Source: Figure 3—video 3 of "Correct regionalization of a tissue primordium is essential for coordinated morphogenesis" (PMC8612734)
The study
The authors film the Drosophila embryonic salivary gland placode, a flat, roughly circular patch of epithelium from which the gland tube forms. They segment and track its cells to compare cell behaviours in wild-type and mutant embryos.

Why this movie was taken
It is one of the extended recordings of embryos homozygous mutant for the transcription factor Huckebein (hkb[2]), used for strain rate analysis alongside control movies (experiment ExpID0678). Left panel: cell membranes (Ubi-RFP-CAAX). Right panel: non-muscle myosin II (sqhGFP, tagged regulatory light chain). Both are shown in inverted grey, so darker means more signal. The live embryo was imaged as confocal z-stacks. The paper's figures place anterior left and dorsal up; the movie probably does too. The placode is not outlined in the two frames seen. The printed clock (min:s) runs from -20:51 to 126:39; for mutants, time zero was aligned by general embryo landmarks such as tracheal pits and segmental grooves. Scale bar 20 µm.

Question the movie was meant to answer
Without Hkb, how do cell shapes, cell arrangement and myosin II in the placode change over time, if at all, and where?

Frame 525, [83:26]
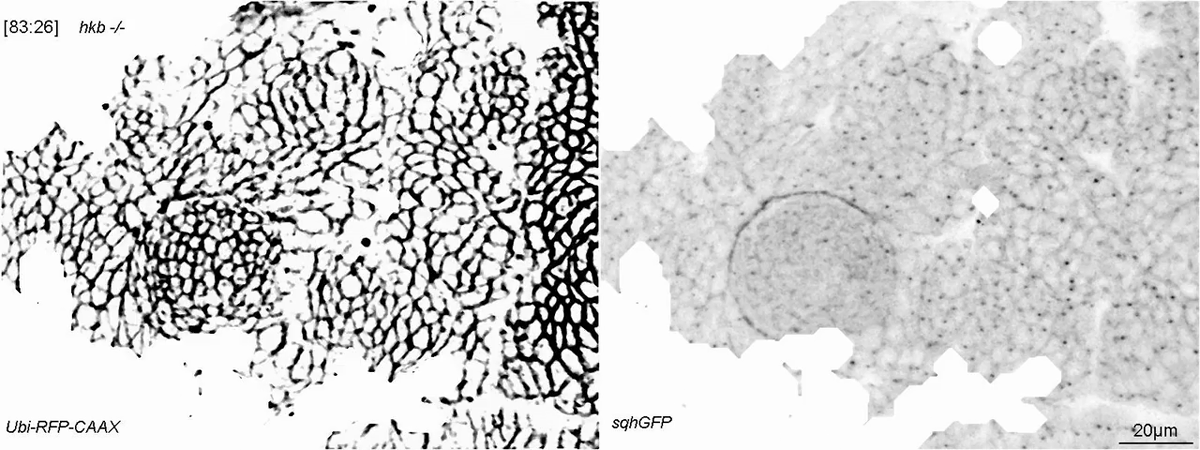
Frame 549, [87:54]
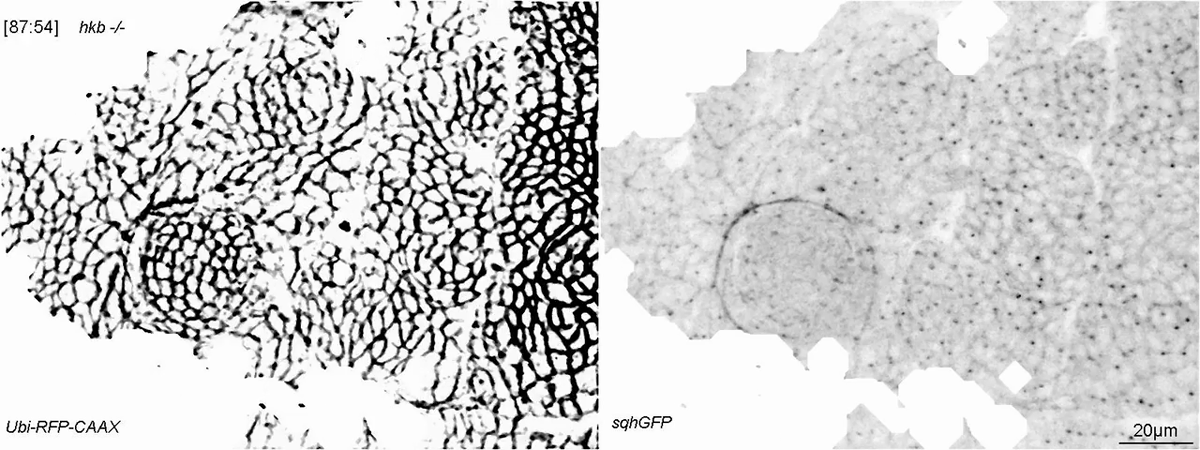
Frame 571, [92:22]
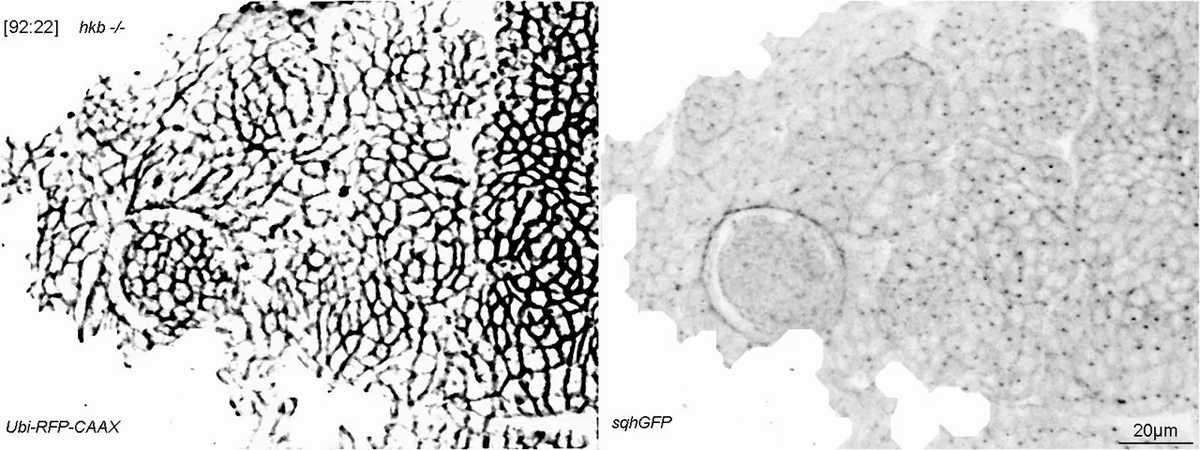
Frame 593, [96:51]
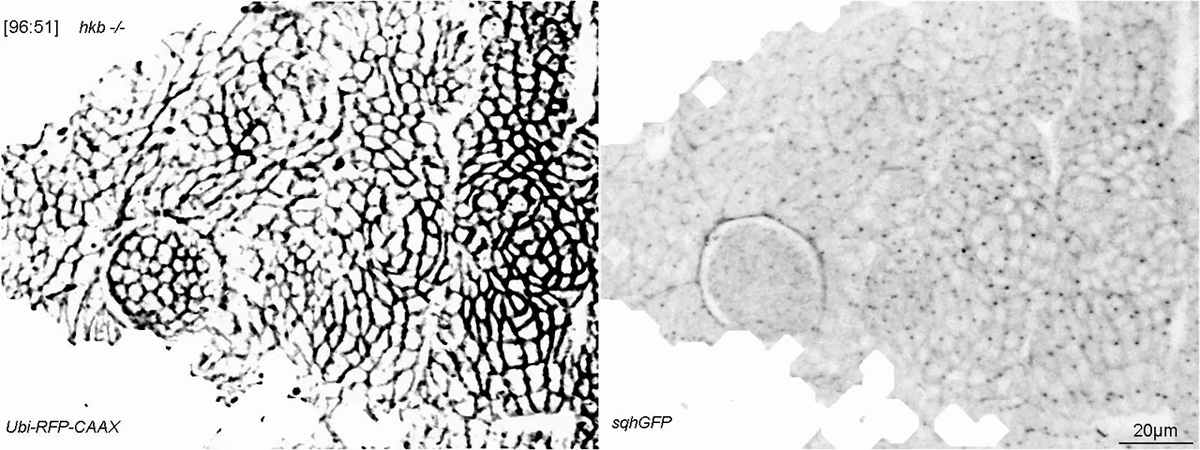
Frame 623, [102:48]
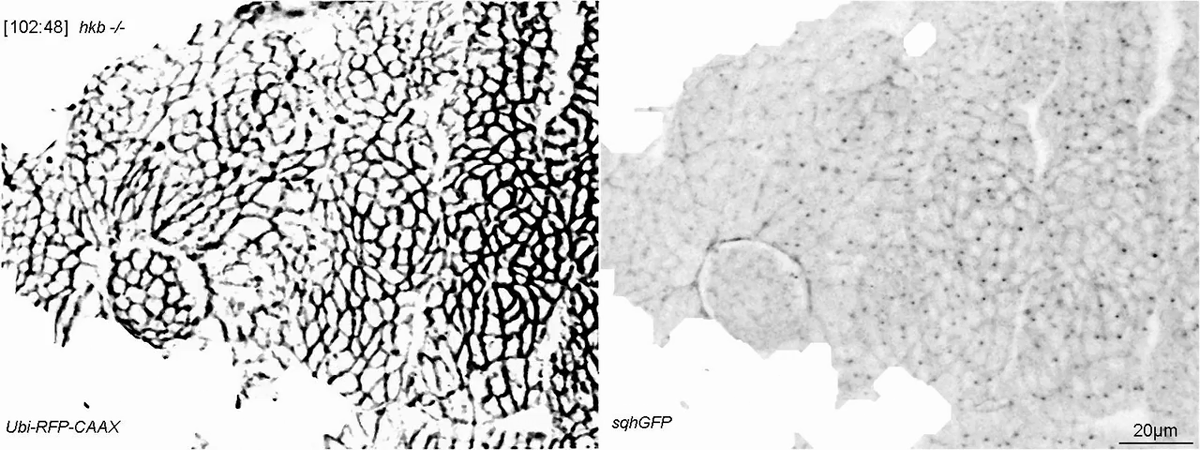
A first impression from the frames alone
Folding seems to start as a ring-shaped moat around a plug, not as a central or off-centre pit. Seen: a thin pale crescent appears just inside the anterior cable at 87:54. By 92:22 it is a curved gap, pale for both membrane and myosin, around a still visible group of central cells. It later thins anteriorly and opens on the dorsal-posterior side. Known: wild-type placodes fold first at an off-centre dorsal-posterior point, and earlier work on hkb mutants describes a pit that is too central. A periphery-first groove matches neither simple picture. Inference: cells just inside the cable tilt or drop first, so the boundary acts as the hinge while the middle sinks as a plug or stays domed. Layer projection could exaggerate the gap.

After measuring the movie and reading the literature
Mutant gland disc sinks behind a crescent-shaped gap
In one fly embryo lacking Huckebein, a crescent-shaped gap opens just inside the gland disc's myosin ring and the disc's outer cells go out of view before its central ones; the authors already marked the crescent on this same movie, and without depth views nobody can tell whether the centre is a raised plug or the floor of a wide pit.

The test that would decide this finding cannot be run: the movie holds no height information. The wider repeat also came out against it, since the one other hkb movie opened shows no comparable gap by its end.

What is seen is solid. In this embryo nothing visibly enters for over an hour; at about 88 minutes a pale crescent opens just inside the anterior part of the myosin ring, in both channels. It grows from 9% of the measurable arc at frame 549 to 56% at 571 and 82% at 623, is 1-2 um wide, and the ring shrinks from 41 to 28 um. It begins anterior and spreads dorsally and posteriorly. It spans more than ten independent stacks. The ventral side is masked, so a ring is not shown. No central hole is seen beforehand, while both wild-type movies show one obvious off-centre hole.

Outer cells leave view first. From frame 549 to 623, 10 of 21 inner-half cells stay tracked, against 1 of 60 outer-half cells; by chance, none. Of 23 cells visible at 623, 11 could be traced back, and 10 of those came from the inner half. Counting against this: the outer half already tracked poorly before the crescent (28 of 76, against 23 of 26), 12 of 23 cells were untraceable, and the fixed 8 um core itself drops from 16 to 9 cells, because cells enlarge or leave.

What it means is untested. The images project the top 4 um under a blanket draped over the tissue. Pallor marks a local drop, but a domed plug in a groove and a flat pit floor behind a closing rim give the same view. The centre's fading myosin and larger cells lean towards the floor. The cable as hinge is inference.

The authors already reported the crescent. Figure 3-figure supplement 2 G-H colours it on this same movie and the text calls it a crescent of subduction at the boundary. Their quantification of this embryo stops near 43 minutes, and strain plots near 60, so the order of cell loss at 88-105 minutes is not measured there. Their Figure 7 model has coronas leaving from the centre outward. Later hkb work reports a broad central invagination.

What remains new is a margin-first order in one embryo, seen from above, which reslicing the stacks could confirm or dismiss.

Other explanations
The first two are versions of the best explanation. 1) Wide flat-floored bowl with the rim closing like an iris; the crescent is the shadow of a steep wall: about 45%. For: cross-sections of other, fixed hkb placodes with a wide central pit, dilated lumens, larger and paler floor cells; also gives margin-first loss from view. Against: nothing decisive in these pixels. 2) True groove around a level or domed plug (first reader): about 25%. For: no earlier central hole, margin first, and one fixed placode with a boundary crescent beside a field of small apices (Fig 3-fs2 D). Against: 0 of 1 repeat, no depth data, fading central myosin. 3) A one-sided anterior-dorsal fold and not a ring: compatible with either; ventral side masked. 4) Pure artefact (repeat, mask, focus, bleaching): under 5%; both channels and more than ten stacks agree. 5) Layer extraction exaggerating width: about 60% as contributor. 6) Tracking bias mimicking margin-first loss: contributes certainly (28/76 outer against 23/26 inner before the crescent), but the disc's visible count also halves from 549 to 571. 7) Cell death making the gap: about 5%; excess death in hkb glands is known (PMC10869137) but not at the boundary strip; not tested here.

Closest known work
Nearest: PMC8612734 (source, opened): same crescent on the same movie, told as late collapse of a central pit; left as new is only the margin-first order of disappearance from view in this one embryo. PMC10869137 (opened, passages): new hkb alleles with broad central invagination, about 30% of hkb[2] embryos central, dying cells mostly mid-domain; no margin-first order in passages read. PMC5338918 (opened, passages): wide pits and lumens in other salivary gland perturbations; no moat in passages read. PMC3562440 (opened, passages): tensed cable shortens while wild-type cells enter a focal dorsal-posterior pit. PMC7217937 (opened, passages): mouse placodes sink with centre down and periphery up by cell migration; different tissue and mechanism. PMC6089598: search listing only. Myat and Andrew 2000b, 2002: known only through citations.

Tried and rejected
Repeated or single bad frame: rejected. Central pit before the crescent: not found in grey level; wild-type pits, the positive control, are obvious in smoothed maps, though that control used a different summary than the radial one. Matching at 7 px: dropped, null 28-56%. Peak-pallor boxes for the main movie in a check hit masks or outside tissue and were not used. First tracking run had no null and was superseded. Other hkb movie: no comparable band to 95:30. Not run: radial tracking in the other hkb or wild-type movies; depth; cable manipulation.

